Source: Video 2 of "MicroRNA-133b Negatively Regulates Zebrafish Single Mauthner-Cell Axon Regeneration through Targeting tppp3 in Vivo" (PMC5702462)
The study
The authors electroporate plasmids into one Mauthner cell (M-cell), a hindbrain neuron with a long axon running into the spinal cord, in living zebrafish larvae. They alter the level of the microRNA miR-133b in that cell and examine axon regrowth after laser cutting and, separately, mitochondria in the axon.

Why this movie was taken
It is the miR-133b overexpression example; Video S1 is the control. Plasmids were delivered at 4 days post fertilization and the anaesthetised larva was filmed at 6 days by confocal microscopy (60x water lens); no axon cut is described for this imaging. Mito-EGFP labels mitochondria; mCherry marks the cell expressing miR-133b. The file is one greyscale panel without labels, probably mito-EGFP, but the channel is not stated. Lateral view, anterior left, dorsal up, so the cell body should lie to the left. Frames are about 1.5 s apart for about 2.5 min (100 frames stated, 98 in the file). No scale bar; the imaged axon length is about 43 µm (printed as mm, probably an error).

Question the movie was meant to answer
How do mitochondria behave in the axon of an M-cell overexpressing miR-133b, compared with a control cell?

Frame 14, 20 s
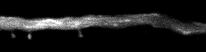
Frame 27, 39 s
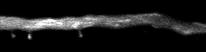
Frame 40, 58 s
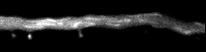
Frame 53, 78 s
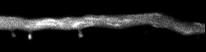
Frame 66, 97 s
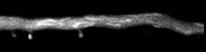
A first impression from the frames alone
A retrograde mitochondrion turns off the shaft into a collateral and stays at its tip. As tracked in the notes, one mobile patch runs toward the soma and reaches the branch base at 66-67 s. The stalk then brightens at 69 s and the tip by 73 s. In the contact sheets the tip is a small hooked foot up to about 62 s and a fuller teardrop from 74 s to the end. A shaft-stalk-tip sequence is hard to produce by a focus change. A returning organelle delivered to a side branch suggests that retrograde traffic can restock collaterals and is not only cargo bound for the soma. It would probably need a dynein-to-kinesin switch, since axonal microtubules are usually plus-end out. The background describes only movement along the axon.

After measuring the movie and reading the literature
A mitochondrion heading back enters a side branch
In one living zebrafish nerve fibre, one mitochondrion that seemed to be travelling back towards the cell body turned into a tiny side branch and its signal stayed at the branch tip for the rest of the recording, while another later passed the same branch.

The shaft is packed with stationary mitochondria, and three small stalked processes hang from its ventral side. The question was whether a moving mitochondrion really leaves the shaft and enters the most distal one. This is one event in one axon, seen in one focal plane; volumetric imaging and photoconversion, which would settle it, are not available.

The event is there. Sampling along the shaft and down the stalk gives one continuous line. The object moves from x=135 at frame 23 to x=81 at frames 45-46, slowing from about 0.40 to 0.24 um/s, then enters the stalk. It stays above 2.1 SD in every frame, and its path score of 3.7 compares with at most 1.5 in shuffled frames. Signal peaks at the base at frame 46, in the stalk at 47, and steps up at the tip over 47-49. The tip gains 31% and keeps it to the end. The other two tips show no such pair of changes, and the new spot lies beside the old one.

Several results went the other way. The tip was already brightening slowly with a neighbour, which is focus or display drift. The track is secure only from frame 23, not frame 9. One loose test favoured the object passing the branch; it rewarded resting on the bright base. A fixed baseline favours the stalk, 11.4 against at most 4.9, and artificial runners of about half the brightness would have been detected beyond the branch. That detector did find a later leftward runner that passed the same branch, so turning in is not the rule.

Direction rests on the stated orientation, supported only loosely by mainly rightward runs in the control movie. A motor switch is inference: zebrafish sensory axons are mostly plus-end-out, but this process was not tested. Restocking is a function that one delivery cannot show, and nothing links it to miR-133b; the control movie gave no event in one opportunity.

The paper counts movers and speeds and does not mention branch entry in the passages read; its only figure of this experiment, Figure 6, shows rightward runs in overexpressing cells. The nearest paper, from the same group and cell, reports retrograde shaft runs. Reversals, persistence of returning mitochondria and capture of circulating vesicles are known. What is left as new is the in vivo rerouting of one mitochondrion into a side branch, with the caveat that the most relevant culture study could not be opened.

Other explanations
1) Focus or drift: explains the slow ramp at two tips, not a two-frame step at one tip after a stalk pulse. ~3% for the step.
2) Coincidence: the runner leaves the plane at the base while an unrelated organelle slips down the stalk. The handover within 3 frames argues against it; one plane cannot exclude it. ~5%.
3) The runner passes the branch: one loose score favoured this (2.02 v 1.43), but the fixed-baseline and brightness-matched tests do not. A faint fast leftward streak near x=80 at f36-38 is a different object, if real. ~2%.
4) Two organelles joined near x=100: no gap in per-frame signal (lowest 2.1 SD), but the speed changes there. ~10%; branch entry would stand with a ~3 um run.
5) Left is not somaward, so ordinary anterograde delivery: ~15%; no landmark in the file.
6) File artefacts: no repeated frames; tip unsaturated.

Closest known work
Nearest, PMC5258718 (opened by keyword): same group, same cell, mito-EGFP; mostly anterograde, distal retrograde 0.555 um/s. Same: retrograde shaft runs. New here: one such run ending in a side branch.
PMC6579510 (opened by keyword): zebrafish sensory axons; direction can reverse in slow phases, mostly resuming the original direction; branch points named as future work.
PMC7896009 (opened by keyword): retrograde transport shapes mitochondrial distribution; returning mitochondria persist for days. Differs: no single organelle seen entering a branch.
PMC13202839 (opened by keyword): circulating dense-core vesicles captured at terminals in Drosophila; closest logic, different cargo.
PMC6751374 (opened by keyword): mitochondria occasionally in growth-cone filopodia, docked by syntaphilin; growing tip, not a collateral.
PMC6134038 (opened by keyword): stalled mitochondria at axonal branch points; cultured motor neurons.
PMC10958033 (abstract only): mitochondria at boutons stabilise collaterals.
PMC6740379 (Ruthel and Hollenbeck 2003): tried, not open; may hold this behaviour in culture.

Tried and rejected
Whole-shaft kymographs were too crowded to link the runner to the branch; sampling along the curved path resolved it. Automated tracking from x=154 at f20 lost the object. The Video S1 neck event looked like a repeat but was a shape change. A loose pass-or-turn score favoured passing and was replaced after a brightness-matched test. Patch intensity in the shaft (~+600) agrees only roughly with the tip gain (~+450), so conservation is not claimed. Slow tip brightening was rejected as delivery.

